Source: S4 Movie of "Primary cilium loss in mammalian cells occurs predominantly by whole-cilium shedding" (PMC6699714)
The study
The authors use long-term live imaging of mouse kidney collecting duct cells (IMCD3) to ask by what physical means cells lose their primary cilium. Cells are starved of serum for 24 h so that many grow a cilium, then given 10% serum to bring them back into the cell cycle.

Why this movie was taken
It is one of a set of example movies, each following a single cilium so that its length can be measured over time. Serum-starved cells were the controls; this one is taken to be from a serum-stimulated cell, though its caption does not say so. Green is SSTR3::GFP, a membrane marker enriched in the ciliary membrane. Red is taken to be mCherry-PACT, a centrosome marker showing the position of the basal body. Single panel, a 3D rendering of confocal stacks (0.5 µm slices) that appears to be seen from the side. One stack every 46 s; the clock runs from 0:00:00 to 2:21:04. Whether zero is exactly serum addition is unsure. Scale bar 5 µm.

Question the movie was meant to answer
How does the length of this one cilium behave over time, and at what pace does any change happen?

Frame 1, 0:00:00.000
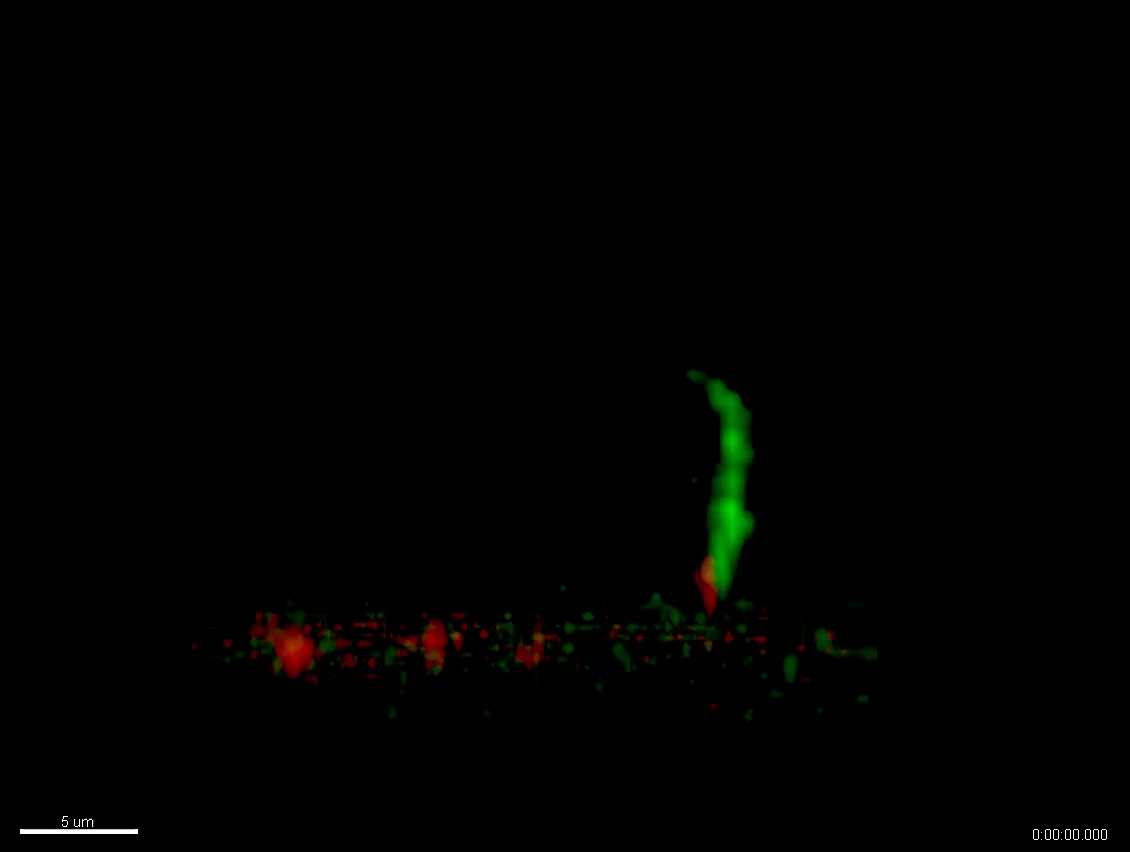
The kidney collecting duct cell carries a fully assembled primary cilium, the single antenna that an epithelial cell extends from its apical surface. Its core is a microtubule axoneme templated by the basal body, a modified mother centriole, and it is wrapped in a membrane enriched in receptors such as SSTR3. Intraflagellar transport carries tubulin to the tip and returns cargo, so length reflects a balance between assembly and removal. Because the same centrioles serve the spindle poles, cells generally lose the cilium as they re-enter the cell cycle, which serum probably prompts here. The cilium could shorten gradually from the tip, collapse quickly, or be cut off whole; the pace of length change should help tell these apart.

At the start, SSTR3::GFP fills a continuous shaft about 9–10 µm long, rooted beside a PACT-marked spot that is probably its basal body. The shaft stands clear of the cell layer and bends near its tip, where a thin, dim extension could be a tapering end or a small piece of membrane. Signal along the shaft is uneven, but no gap suggests a break. The scattered SSTR3 puncta below are probably vesicles or plasma membrane patches, while the larger PACT bodies away from the cilium may be other centrosomes or aggregates. No disassembly can be inferred yet.

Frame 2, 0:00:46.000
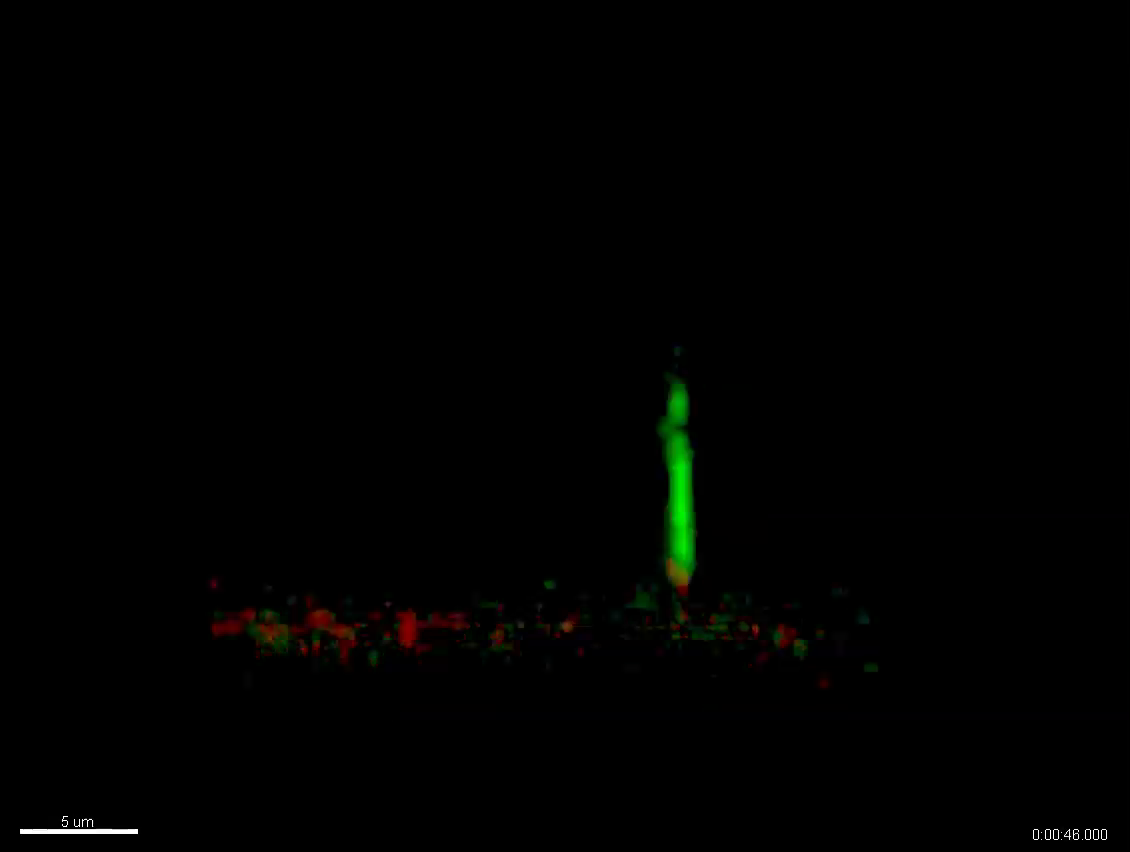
The cilium keeps essentially its full length over these 46 seconds, with no sign yet that the cell is disassembling it. The SSTR3-rich shaft still measures about 9 µm, against 9–10 µm before, and the small difference is within what a change in posture or tilt could produce. What changes is its bearing: the curved distal part now stands nearly upright. An axoneme is stiff but flexible, and a primary cilium generally lacks the machinery for regular beating, so fluid motion or movement at its anchorage probably swung it.

The PACT spot now sits directly under the shaft and overlaps its lower end, strengthening its identification as the basal body. A notch with a sideways step has appeared below the tip. It could be a kink or local membrane constriction, but sway between successive optical slices would look the same. The faint speck beyond the tip may be thin tip membrane or a vesicle; shedding cannot be claimed from it.

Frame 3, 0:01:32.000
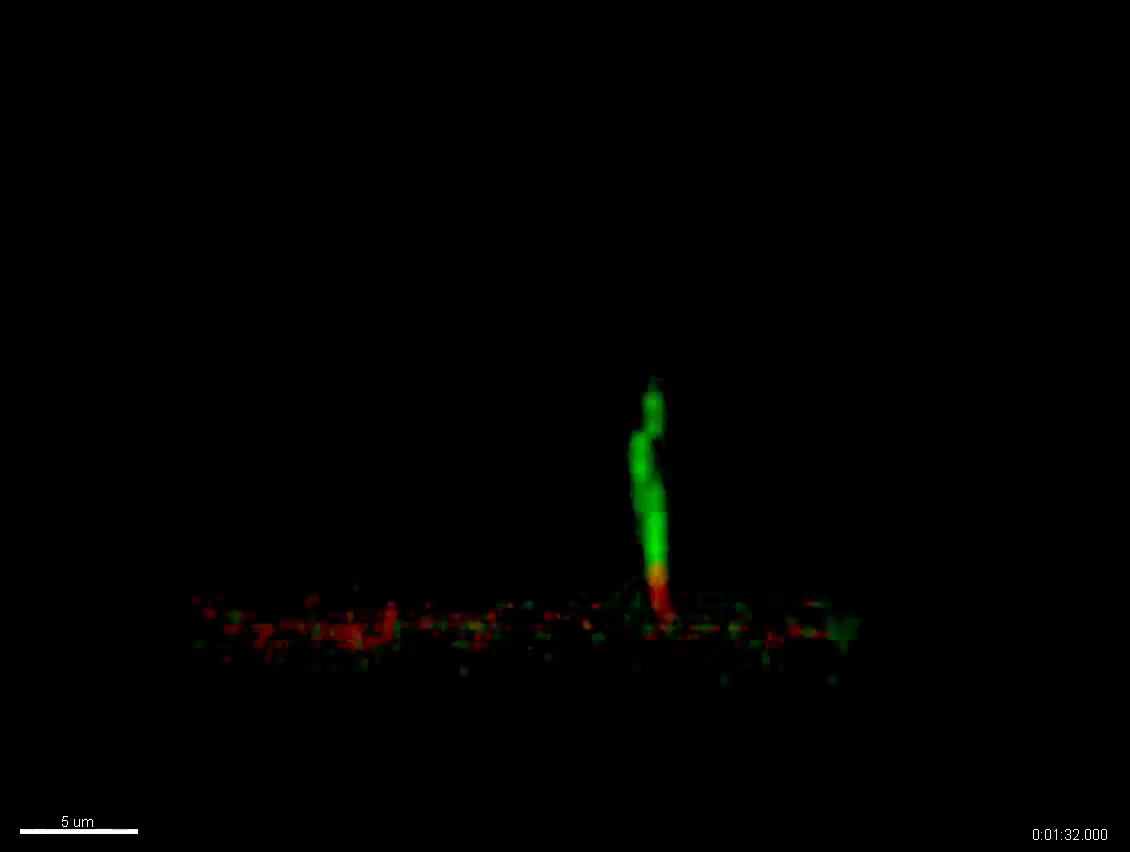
The cilium is still holding its length, so the cell shows no measurable disassembly in these first minute and a half. Its SSTR3-rich membrane spans about 8–9 µm, and a bow in the shaft can account for the small difference from before. The axoneme is probably flexing passively about its anchored base.

The step about 2 µm below the tip has returned, with a larger sideways offset. That could mean a persistent bend or a weak point, but a shaft swaying between optical slices would look the same. The distal piece still meets the shaft, so it has not been shed, and the faint signal at its end now joins the tip, which favors thin tip membrane over a free vesicle.

PACT now extends nearly 2 µm below the SSTR3 base, too long for one centriole. It may include the basal body, surrounding pericentriolar material and the daughter centriole, stretched by axial blur. The cilium remains anchored there.

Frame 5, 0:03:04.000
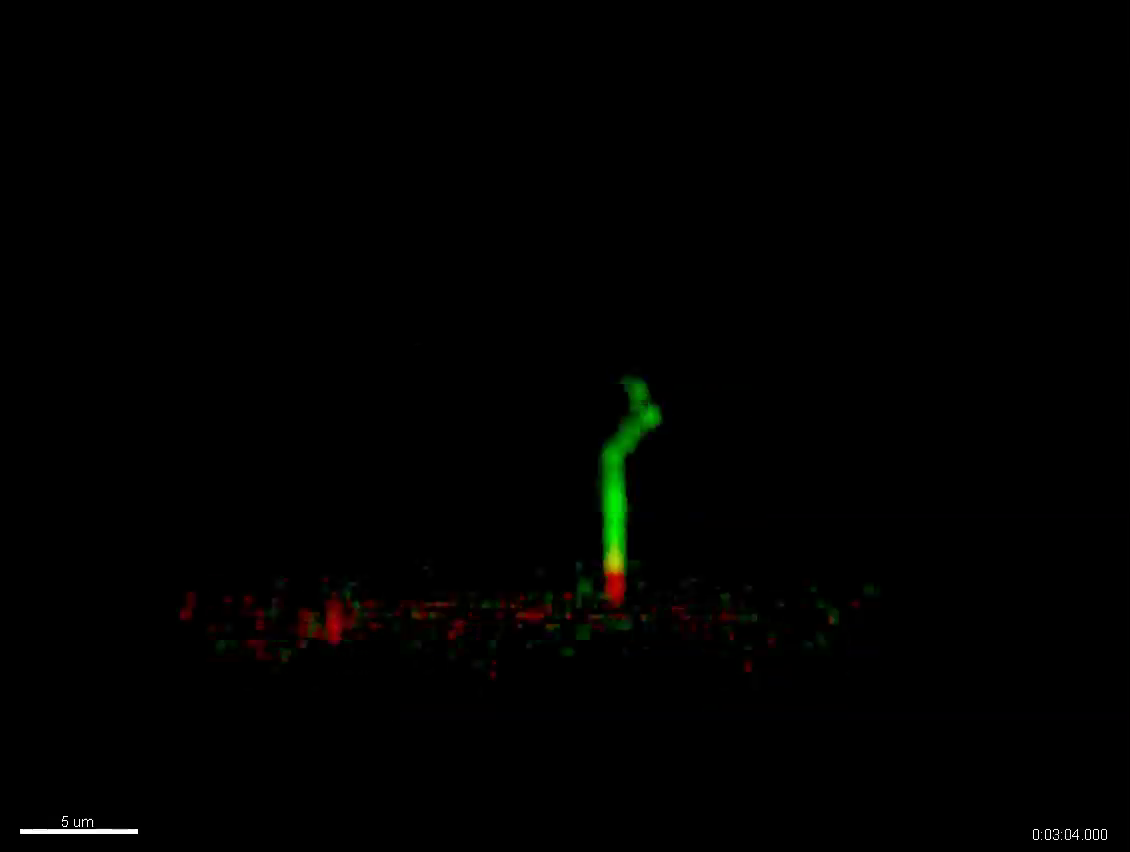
The cell still keeps its whole cilium: traced along its bends, the SSTR3-rich shaft measures about 9 µm at three minutes, as at the start. Its slightly lower height is accounted for by bending, so there is no net disassembly yet.

The outer part is now the most mobile. The proximal 5 µm stands straight over the PACT-marked base, while the distal 4 µm leans away and then folds back near the tip. In other kidney cells the axoneme loses microtubules toward its tip, so this cilium probably bends more easily there. The tip segment looked almost detached midway through the interval, but it now meets the shaft, so it was not shed. Its offset also reversed direction, which favors sway, exaggerated by slice-by-slice imaging, over a fixed weak point.

The base has shifted nearly 2 µm sideways, with a similar shift in a distant PACT body, suggesting that sample drift contributes. The PACT signal remains joined to the shaft, so anchorage is intact.

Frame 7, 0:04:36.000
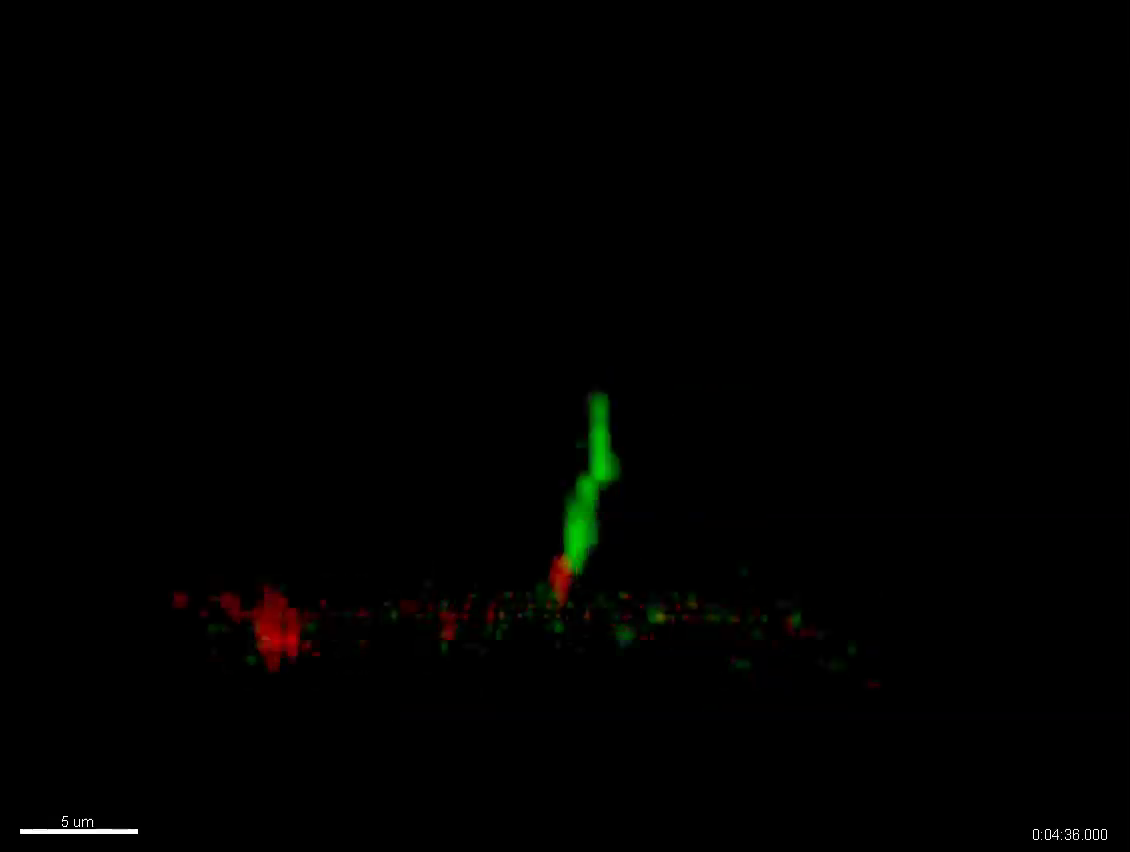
The cilium is still rooted and continuous, and the cell shows no clear disassembly by 4.6 minutes. Traced along its bends, the SSTR3-rich shaft measures about 8 µm, against about 9 µm before. It looked shorter still, nearer 7.5 µm, while leaning strongly midway, then partly recovered as it straightened. That reversal favors changing tilt, partly hidden in a side view, over steady tip loss, though slight shortening cannot be excluded.

The bend reached down into the proximal shaft as it leaned, so the base is not rigidly upright. The step now lies about 4 µm below the tip rather than 2 µm, which further weakens the idea of a fixed weak point; sway between slices remains the likelier cause.

The PACT-marked base and the distant PACT body both shifted about 2 µm the same way, supporting sample drift. PACT now leans slightly beside the shaft's lower end but still meets it, probably reflecting tilt or movement between channels rather than lost anchorage.

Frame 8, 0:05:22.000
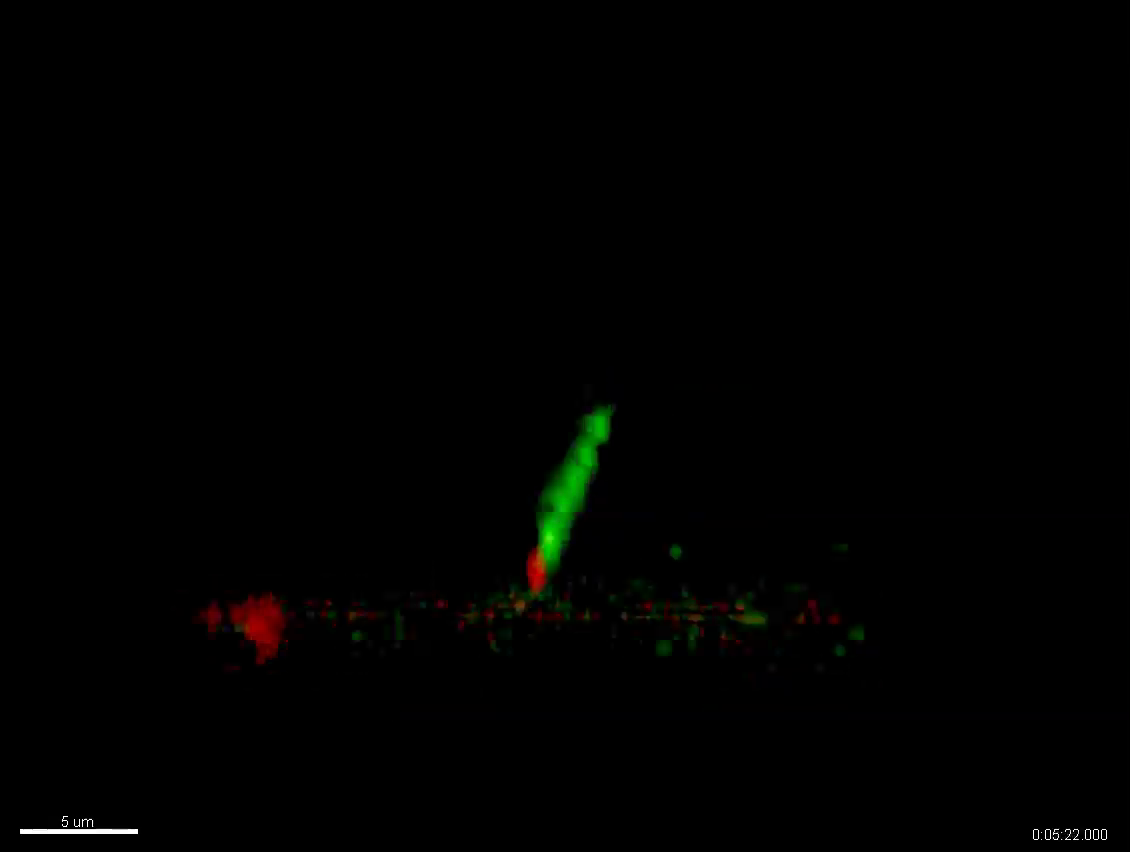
The cilium has straightened without measurable loss in this interval, so the cell still shows no rapid disassembly. The SSTR3-rich shaft now leans as a nearly straight rod of about 7.5–8 µm, close to the 8 µm of 46 seconds ago. Both values sit below the starting 9 µm, so slow tip shortening is possible, but a lean toward or away from the viewer could hide the same amount. The large mid-shaft step has gone, as expected of a flexible axoneme swaying between slices rather than one weakened at a fixed point.

PACT still touches the shaft's lower end on the same side and has moved with it by about 1 µm, so the basal body probably remains attached.

A round SSTR3 spot now lies above the cell layer, about 5 µm from the cilium. It could be a vesicle or a bit of membrane, but nothing links it to the intact tip, so it is not evidence of shedding.

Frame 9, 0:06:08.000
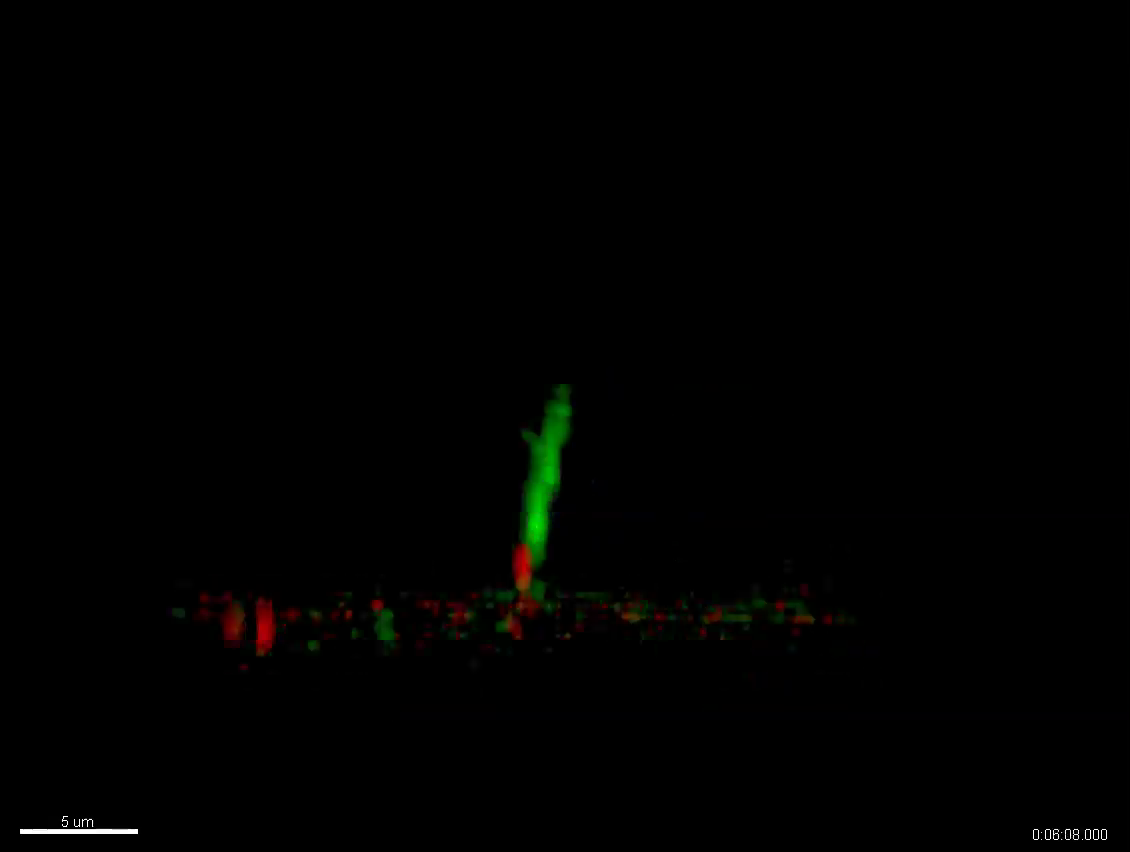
The cilium holds its length and turns more upright, so the cell still shows no net disassembly at six minutes. The SSTR3-rich shaft measures about 7.5–8 µm, as it did 46 seconds ago, and its tip stands about 1 µm higher. That height comes from the steeper posture rather than growth. The absence of further loss weakens the case for steady tip shortening since the start, though tilt toward or away from the viewer still limits that comparison.

A short, dim SSTR3 spur now projects sideways about 2 µm below the tip. It could be a small membrane bulge, perhaps the start of a bud, or the flexible distal shaft caught in two positions as slices were collected. It is still joined to the shaft and seen only once, so it is not evidence of shedding.

PACT still flanks the shaft's lower end, so the basal body probably remains attached. The isolated SSTR3 spot is gone from its earlier place, as expected of a loose vesicle or debris.

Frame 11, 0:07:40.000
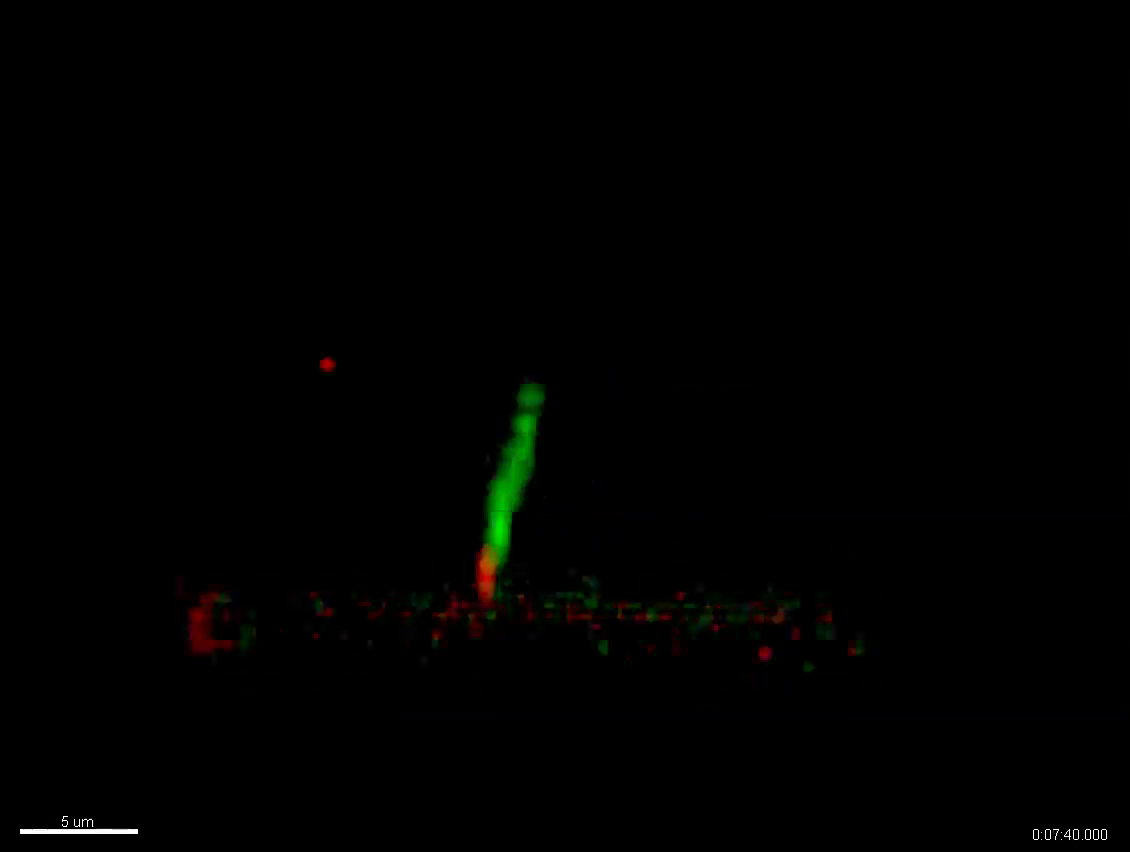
The cilium again keeps its length, and the cell shows no net disassembly by 7.7 minutes. The SSTR3-rich shaft measures about 8 µm, matching the 7.5–8 µm of the last two notes, so rapid collapse or whole-cilium release has not begun. Slow loss too small to separate from tilt remains possible.

The side spur disappeared within 46 seconds and left no SSTR3 particle nearby, which favors brief sway between slices over a growing bud, although a small vesicle could have drifted away unseen. The outermost 1 µm is now a rounded, dimmer segment, with a faint narrow band separating it from the shaft. That could be a local membrane constriction, but similar steps have come and gone, and the tip still appears joined.

PACT overlaps the shaft's lower end more fully, which fits continued basal body attachment. The base has moved about 1.5 µm, with the distant PACT signal shifting the same way, so sample drift probably contributes.

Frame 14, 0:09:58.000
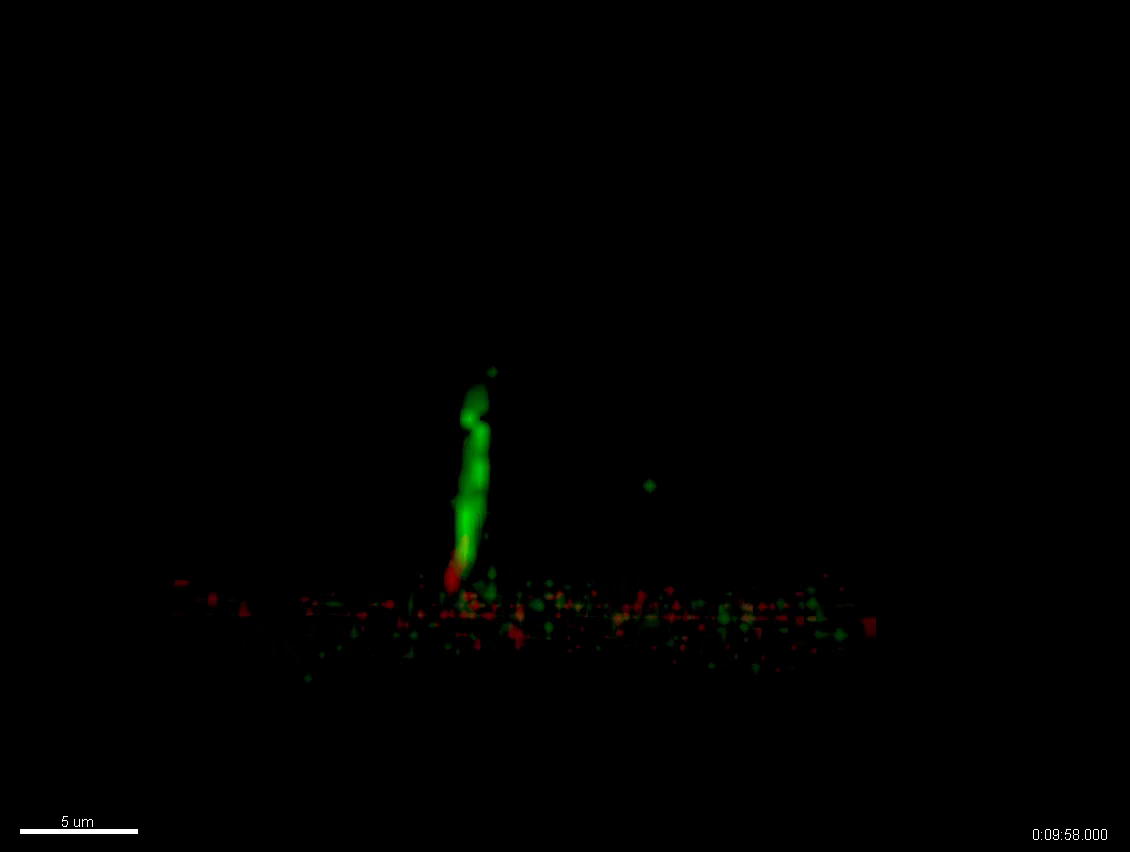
The cell still maintains its cilium, with no net disassembly by ten minutes: the SSTR3-rich shaft measures about 8 µm, matching 7.7 minutes. In between it leaned over and stood up again while length varied by only about 0.5 µm, no more than changing tilt could produce. Length has therefore been roughly stable for about five minutes.

The distal 1.5 µm is now offset from the shaft by a notch. Because a step appeared lower down 46 seconds earlier, sway between slices remains likelier than a cut forming at one place.

A faint SSTR3 speck lies just beyond the tip, as one did briefly at 8.4 minutes. Recurrence there hints at thin tip membrane or small vesicles. In other work, IMCD3 cilia release receptor-bearing ectosomes from their tips, but no particle can be followed leaving here, and the shaft did not shorten. The separate SSTR3 spot in the medium has no traceable origin.

PACT still overlaps the shaft's lower end, so basal body attachment probably persists.

